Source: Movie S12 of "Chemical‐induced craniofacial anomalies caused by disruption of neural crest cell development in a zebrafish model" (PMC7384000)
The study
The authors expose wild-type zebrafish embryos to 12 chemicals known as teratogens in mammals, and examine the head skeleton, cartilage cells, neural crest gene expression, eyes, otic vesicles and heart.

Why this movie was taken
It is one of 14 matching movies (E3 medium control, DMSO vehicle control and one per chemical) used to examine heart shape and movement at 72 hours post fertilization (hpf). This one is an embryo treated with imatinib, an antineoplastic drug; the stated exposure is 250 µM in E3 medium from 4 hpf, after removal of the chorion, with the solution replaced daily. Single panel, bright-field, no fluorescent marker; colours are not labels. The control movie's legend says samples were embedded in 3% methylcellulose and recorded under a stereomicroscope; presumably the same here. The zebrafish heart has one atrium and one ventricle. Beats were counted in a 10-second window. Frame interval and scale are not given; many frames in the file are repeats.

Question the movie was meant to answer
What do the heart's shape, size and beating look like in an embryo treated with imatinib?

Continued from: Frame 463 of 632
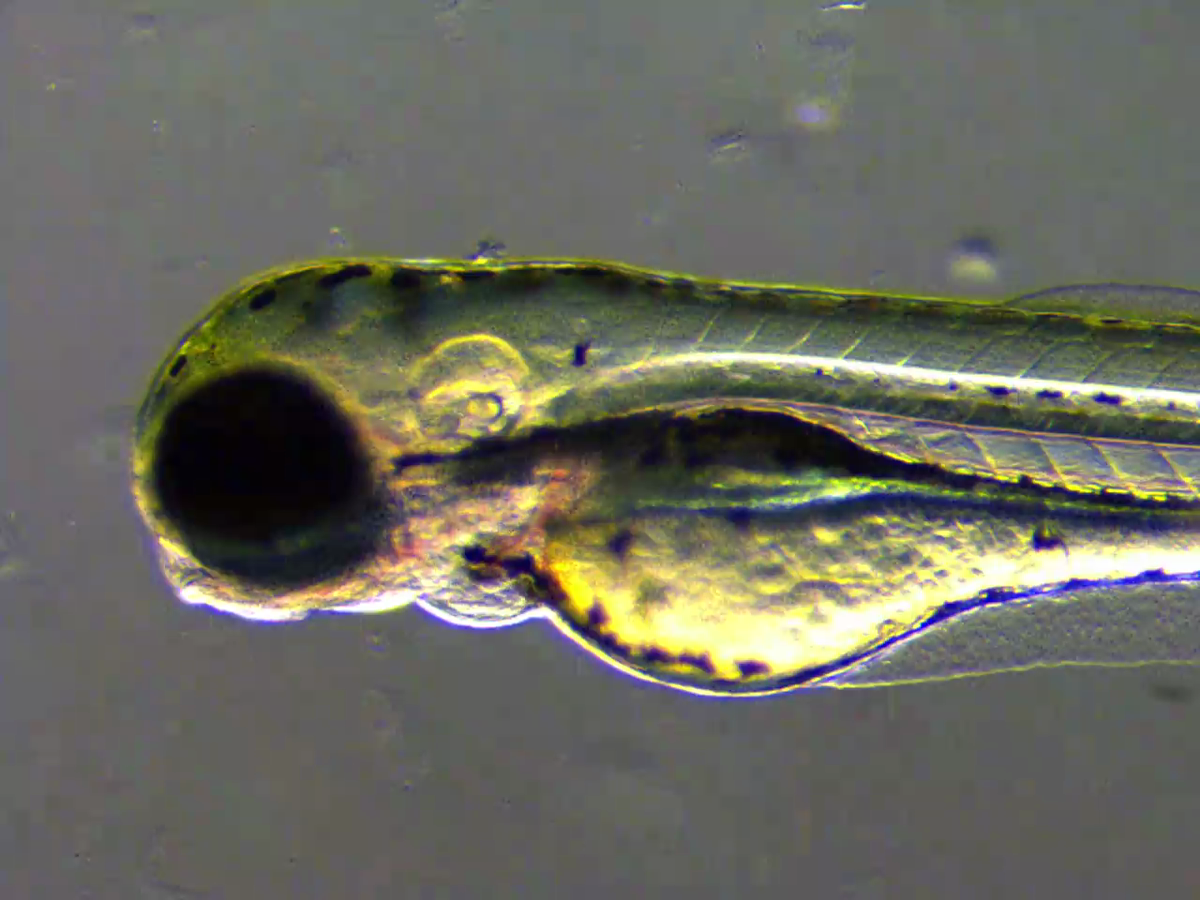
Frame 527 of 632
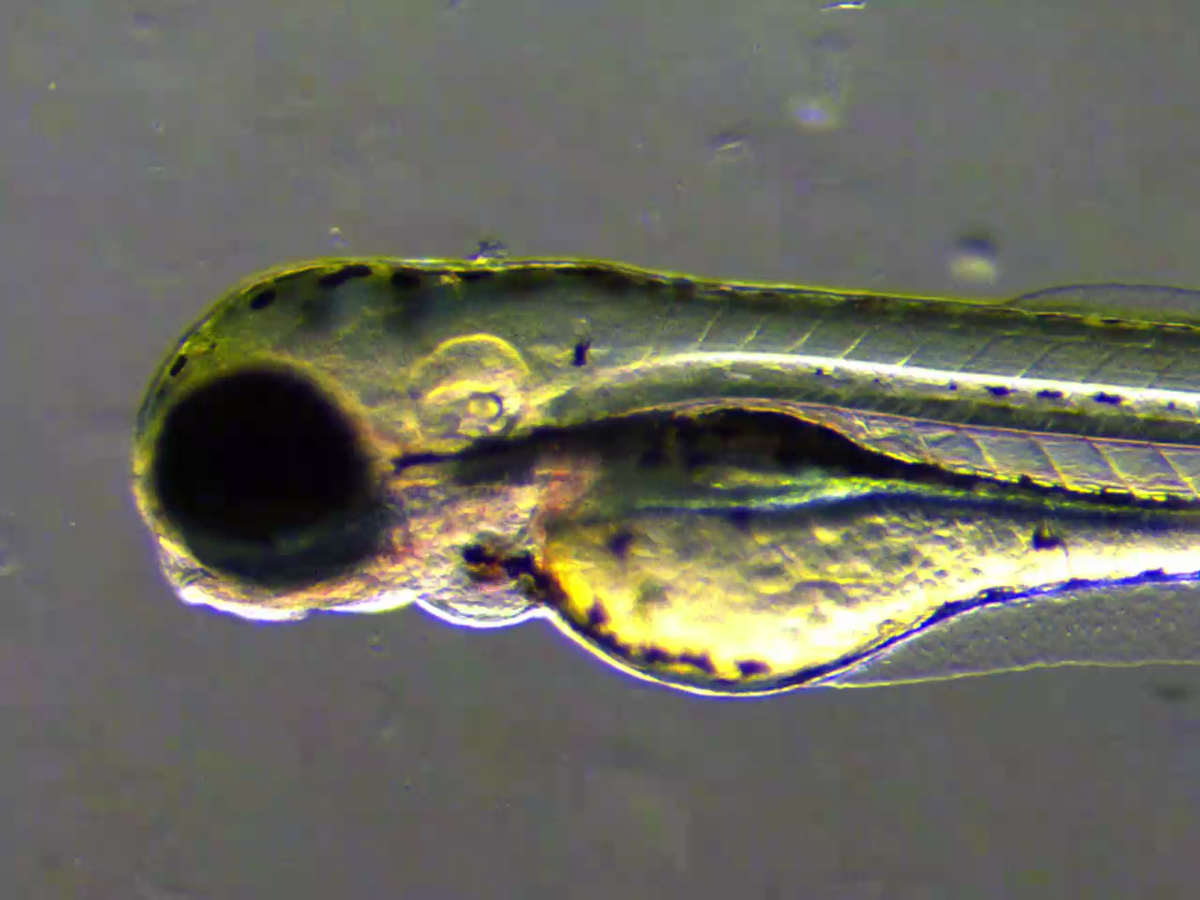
The ventricle beats three more times and ends partly filled, with a compact, dark red blood patch between the melanocytes. The faint trace at the start grows into a full pool within six frames, confirming it as early filling. That pool clears, and two more pools of similar extent follow, each about 18 to 20 frames after the one before, with a pale phase between them.

The beats follow one another without a pause, so the spacing stays within the earlier range and steady pacemaking under imatinib still holds.

The atrial area behind the melanocytes was well filled at the start and holds little blood now that the patch is present, again fitting atrial emptying into the relaxing ventricle. That makes the final patch early filling rather than residual blood. The pericardium remains small, with no sign of fluid build-up.

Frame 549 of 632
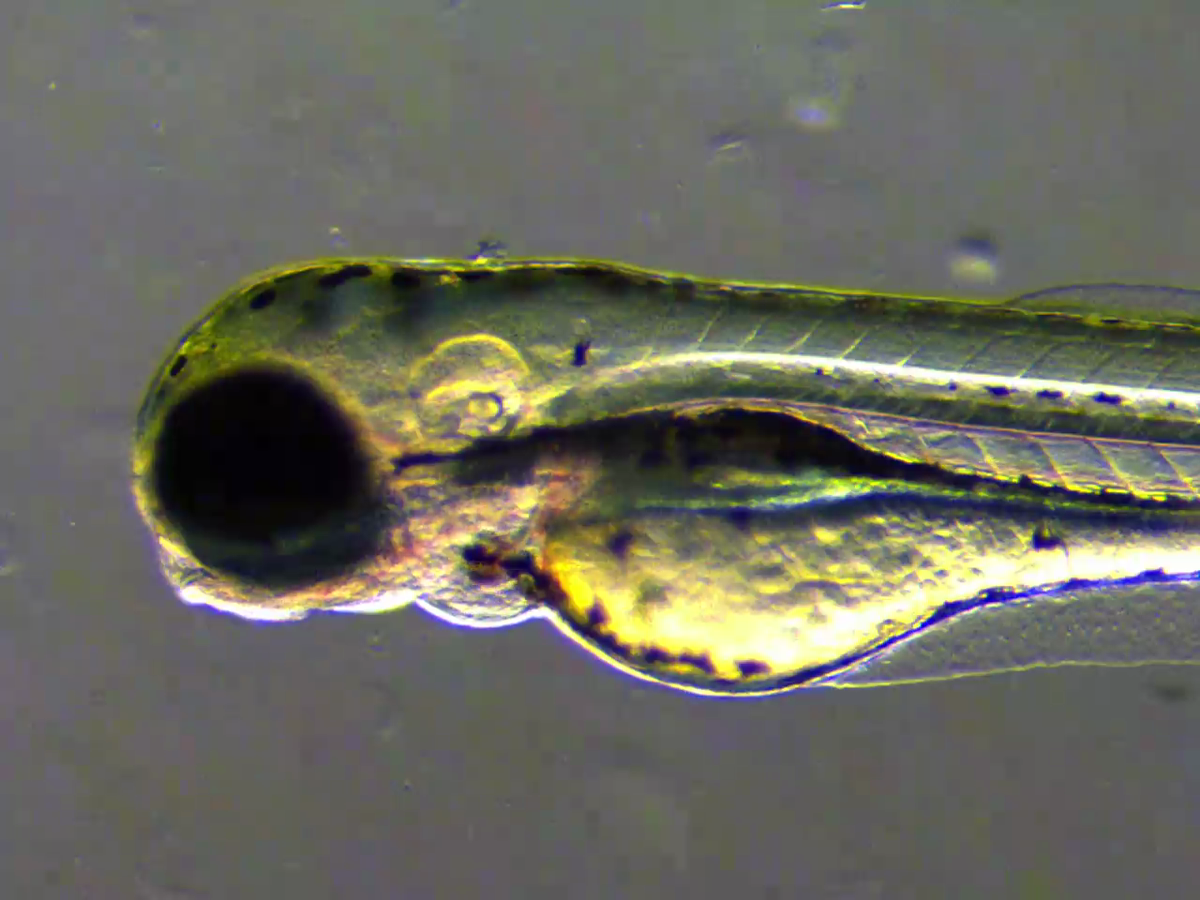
The ventricle completes one whole beat cycle and comes back to the state it started in. The compact patch between the melanocytes grows into a broad pool near the ventral pericardial wall, confirming that it was early filling. The pool stays wide for two views, clears within the next four frames, and the chamber remains nearly empty until the patch returns.

Patch to patch takes 22 frames, matching most earlier spacings, so fairly steady pacemaking under imatinib is better supported, though the rate is still unknown. Ejection is again brisk, while the empty phase lasts roughly 10 to 12 frames. That phase probably combines late contraction with relaxation before atrial blood arrives.

As the ventricle empties, blood first returns to the inlet streak beside the yolk and then fills the atrial area behind the melanocytes, which clears sharply when the patch comes back. The atrium therefore refills during ventricular contraction and empties into the next filling. The pool matches earlier ones and the pericardium stays small, so this heart shows no weakening or fluid build-up.

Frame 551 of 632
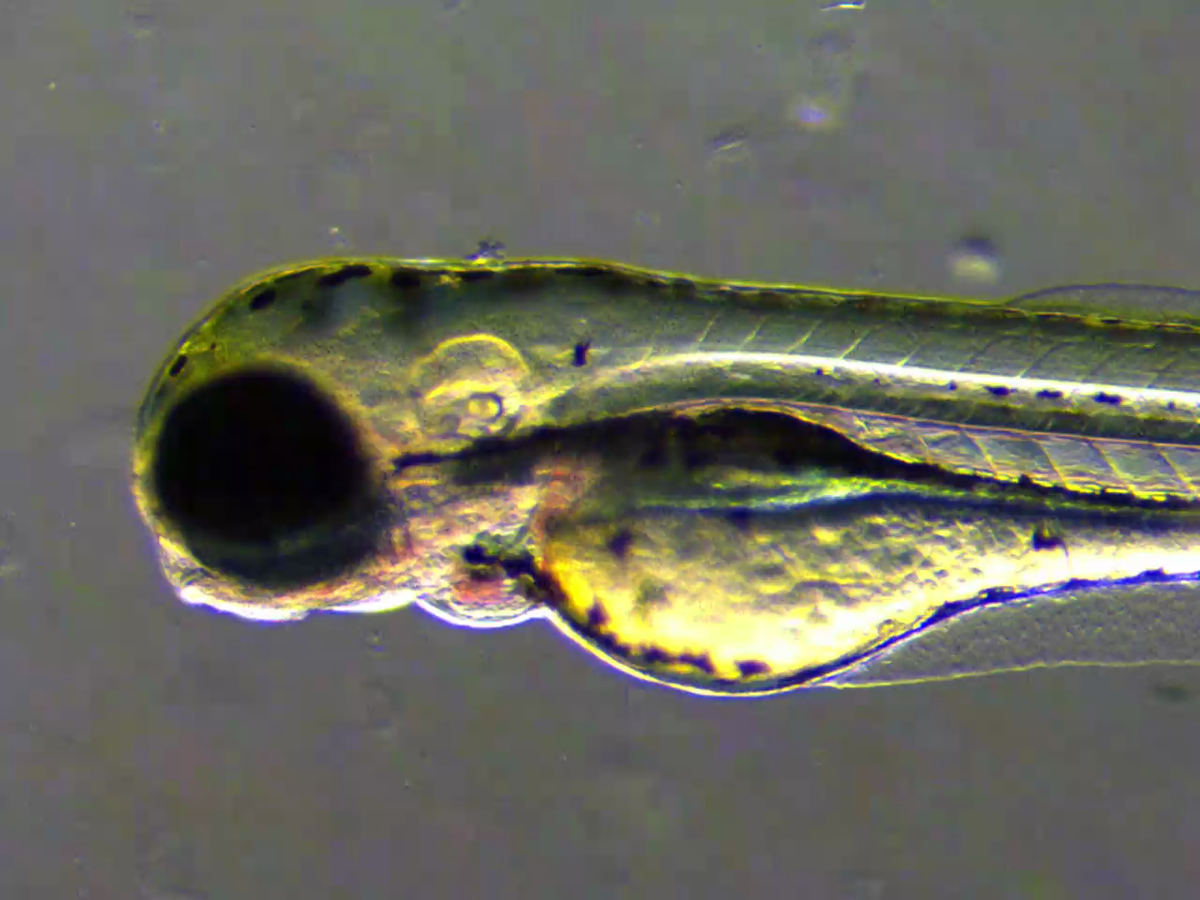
The ventricle fills quickly: within two frames, about a tenth of the 22-frame spacing between matching phases, the compact dark red patch spreads into a broader pink pool below the melanocytes, toward the ventral pericardial wall. This confirms the last patch as early filling and repeats the step seen between frames 25 and 27. Filling this fast is probably driven by atrial contraction pushing blood through the atrioventricular canal, with the relaxed ventricular muscle stretching to take it, although the atrial wall is hidden.

The inlet streak is little changed, perhaps slightly narrower, so it adds only weak support for atrial emptying at this step. A pale rim remains between the pool and the pericardial outline, probably ventricular wall and a little pericardial fluid, and the outline itself does not move. Under imatinib the ventricle therefore still expands readily within a small sac. The following ejection is not yet visible.

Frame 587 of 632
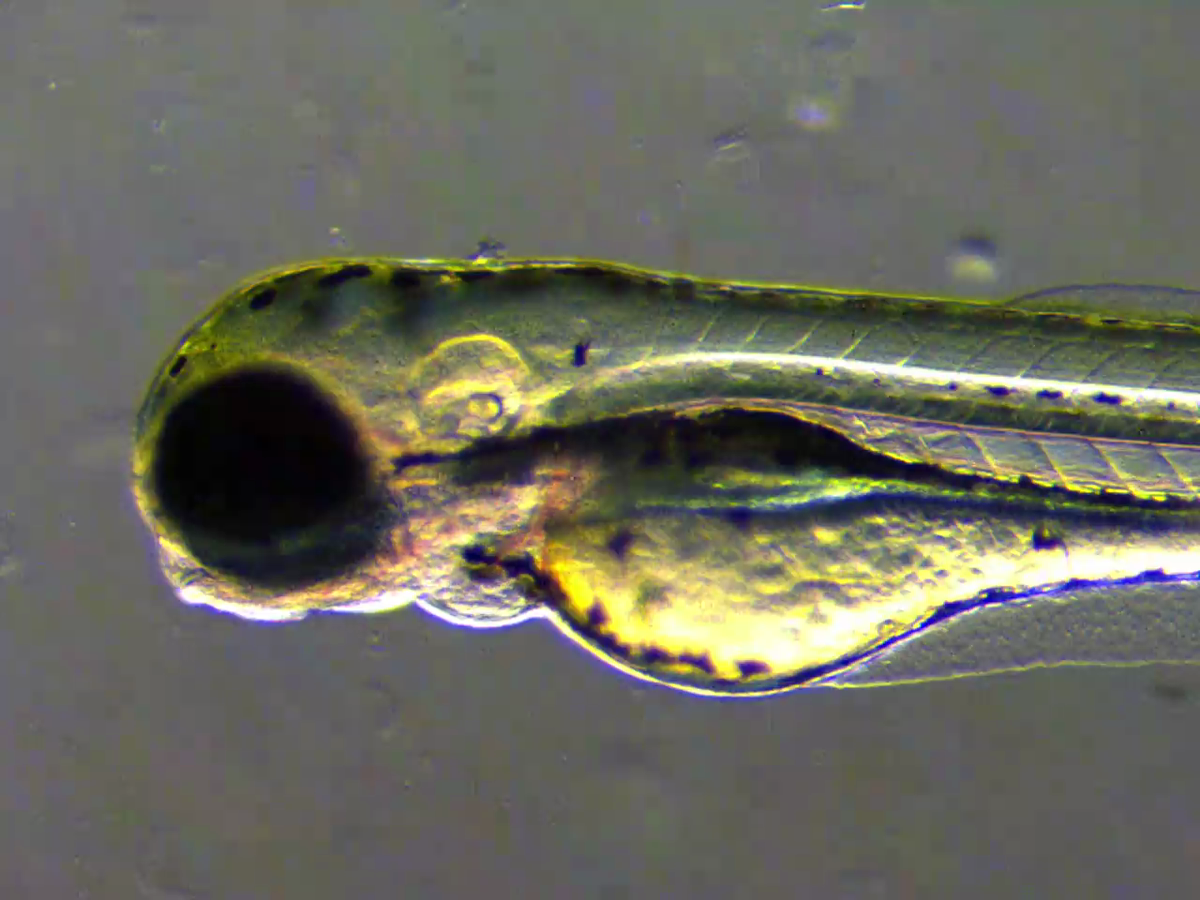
The ventricle ejects, refills and ejects again, so the contraction missing from the last note now follows the rapid filling. Its blood pool has begun to shrink when the image freezes for about ten frames, so the long broad phase is a stall in the recording and not a slow relaxation. When motion resumes the ventricle is already pale with a new trace between the melanocytes, and a full pool returns within four frames. That pool then clears within about six frames, leaving the tissue pale to the end. The two fillings begin about 20 frames apart, so the rhythm continues through the stall and steady pacemaking under imatinib remains the simplest reading.

The atrial area behind the melanocytes holds more blood at the end than when the ventricle was full, in keeping with the usual alternation. The streak beside the yolk is weaker than during the earlier ejection, probably because its blood has moved on into the atrium before the next atrial contraction. The pericardium stays small, with no fluid build-up.

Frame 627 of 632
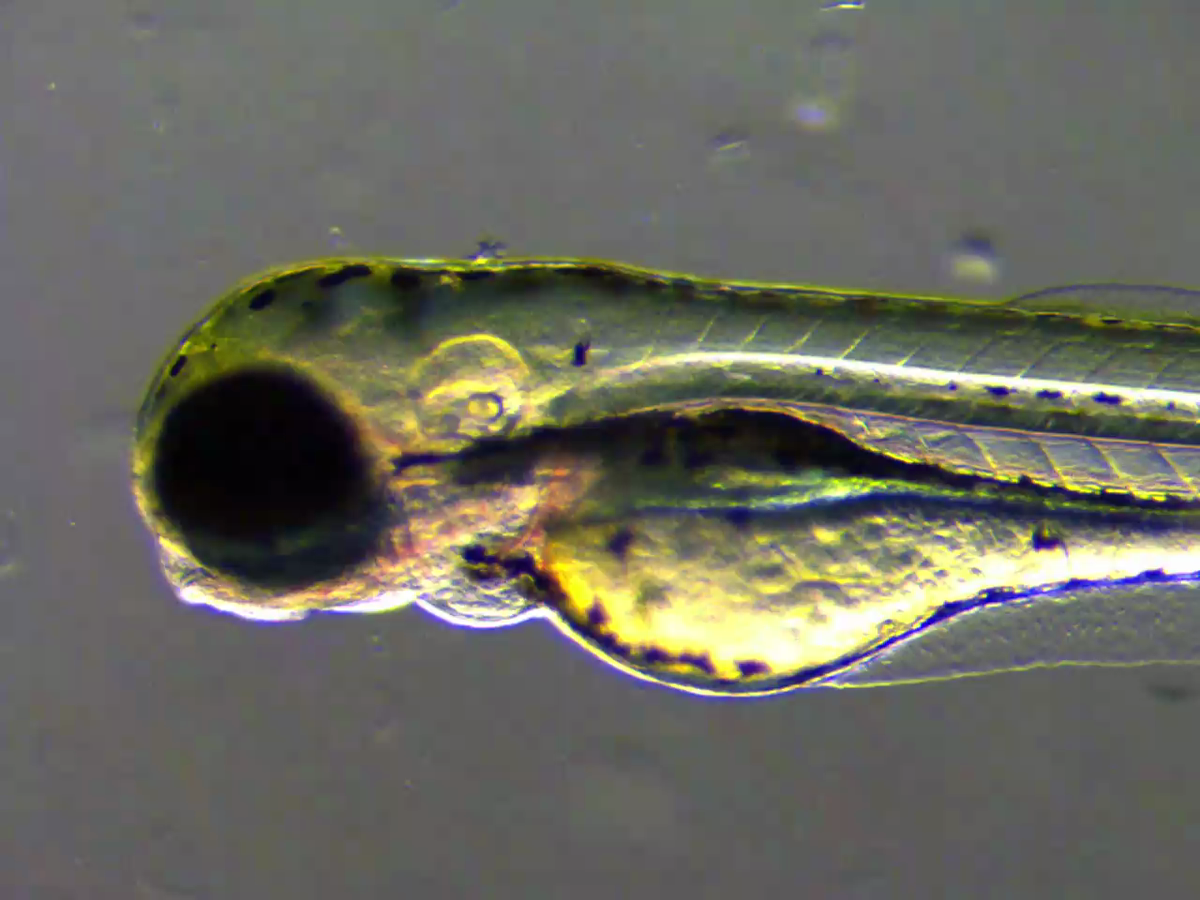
The ventricle runs through two more beats in the same order and ends emptied, almost exactly as it began. Twice, pale tissue gives way to a compact dark red patch between the melanocytes, then to a broad pool near the pericardial wall, then to pale tissue again. Both fillings and both emptied states lie about 20 frames apart, within the earlier range. No extra beat falls between them, so steady pacemaking under imatinib is well supported, though still without a rate.

The pools are close to earlier ones in extent, so the ventricle is not filling less. Blood collects in the atrial area during each pale phase and leaves it as the patch appears, so the chambers still alternate. The atrial blood is similar at both ends, as expected for the same phase.

The pericardium stays small, so this embryo shows a repeatedly emptying heart without visible fluid build-up. Pigment still hides looping and wall thickness, so subtler defects remain possible.

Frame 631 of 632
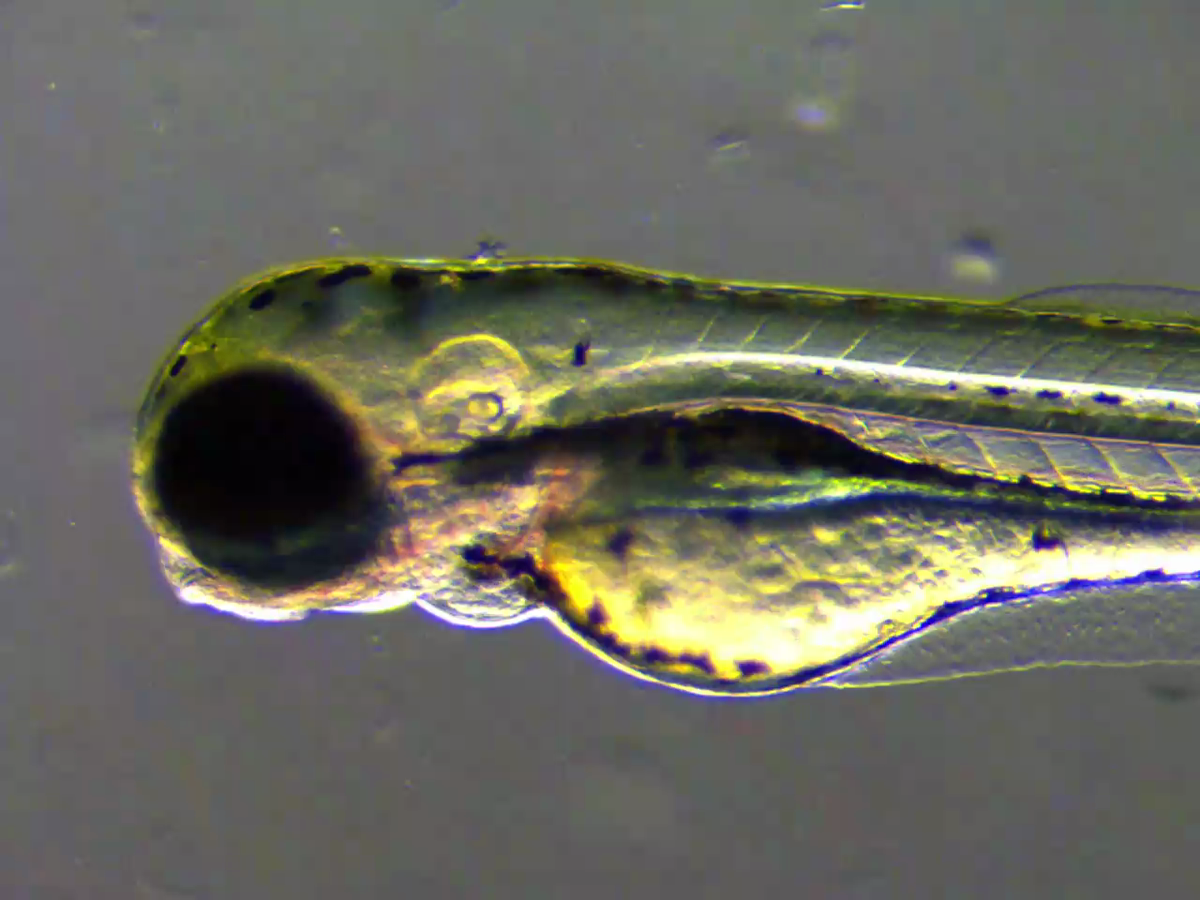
The ventricle stays nearly empty through these last frames, so the movie ends between ejection and the next visible filling. The tissue below the melanocytes remains pale, with at most a faint dark red trace between the pigment cells. Similar traces earlier came just before filling, but this one has not spread, so it could equally be a little blood left after ejection. The last filling began 16 frames earlier, so the next is not yet due and this is not a pause in the rhythm. The muscle is probably finishing contraction or relaxing before atrial blood arrives.

The atrial area behind the melanocytes is well filled while the streak beside the yolk weakens slightly, as in earlier beats just before the atrium emptied. The pericardium is still as small as at the start: over the whole movie, this imatinib-treated heart keeps filling and emptying without visible fluid build-up. Pigment hides the walls, so a normal chamber size cannot be claimed.

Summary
The zebrafish heart takes blood from its venous inlet into the atrium, passes it through the atrioventricular canal to the ventricle, and ejects it toward the pharyngeal arch arteries. Haemoglobin makes the blood in both chambers visible here, while their walls stay mostly hidden by melanocytes. The ventricle repeats one order throughout: a dark patch between the melanocytes, a broad pool, clearing, and a pale phase. The step from patch to pool takes about two frames (25–27, 549–551), and most of the blood clears within about six. There are 29 visible fillings from frame 27 to frame 615, one every 21 frames on average, with none skipped. Atrial blood does the opposite of ventricular blood: it builds up during the pale phase and drops as the ventricle begins to fill, as at 397–405. Redness behind the eye rises slightly after each ejection on average, which fits blood reaching the arch arteries. Pool size shows no progressive loss, and the pericardial outline stays small and still. The image freezes at 11–25 and 555–565; these are recording stalls, not pauses of the heart.

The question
The movie answers this partly. Beating is the clearest result: the imatinib-treated heart beats steadily, its two chambers alternate, and the ventricle clears most of its visible blood each time. If all the movies were recorded alike, its 21.1-frame cycle matches the DMSO control (20.8 frames) and is about 12% slower in rate than the E3 medium control (18.6 frames). With one embryo each, that difference could be ordinary variation. The frame interval is not given; if the clip covers about the 10-second counting window, the rate would be near 180 beats per minute, which is a guess. The pericardial bulge looks no larger than in either control, so there is no obvious oedema. Chamber shape and true size are poorly shown, because melanocytes hide the walls and looping.

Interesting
First, the ventricle holds little visible blood for more than half of each cycle, and fills abruptly just as the atrium empties. Both control hearts do the same, with the ventricle well filled for only about 30% of the time, so this is not evidence of slow relaxation under imatinib. It suggests that filling at this age is driven mainly by atrial contraction. I am sure of the pattern and moderately sure of the cause. High-speed imaging of fluorescent heart muscle and red cells would test it.

Second, melanocytes populate the head and yolk despite a drug that can inhibit KIT. Zebrafish kita mutants keep about 60% of their melanocytes, but these stay near the ear and back and are missing from head and yolk at 2 days; they die only after 4 days (PMC1781495). The migration step was therefore probably not blocked here, while survival cannot yet be judged. Perhaps imatinib inhibits zebrafish Kita only weakly or reached the cells poorly. Melanocyte counts at 2 and 7 days and Kita activity assays, compared with mutants, would test this.

Third, the lower jaw ends beneath the eye. It does so in both controls too, although here its tip seems to lie slightly further behind the snout. This could reflect delayed growth or altered neural crest development through PDGF receptors, but head angle and single embryos could mislead. My confidence is low. Alcian blue staining and later-stage imaging would distinguish delay from lasting loss.

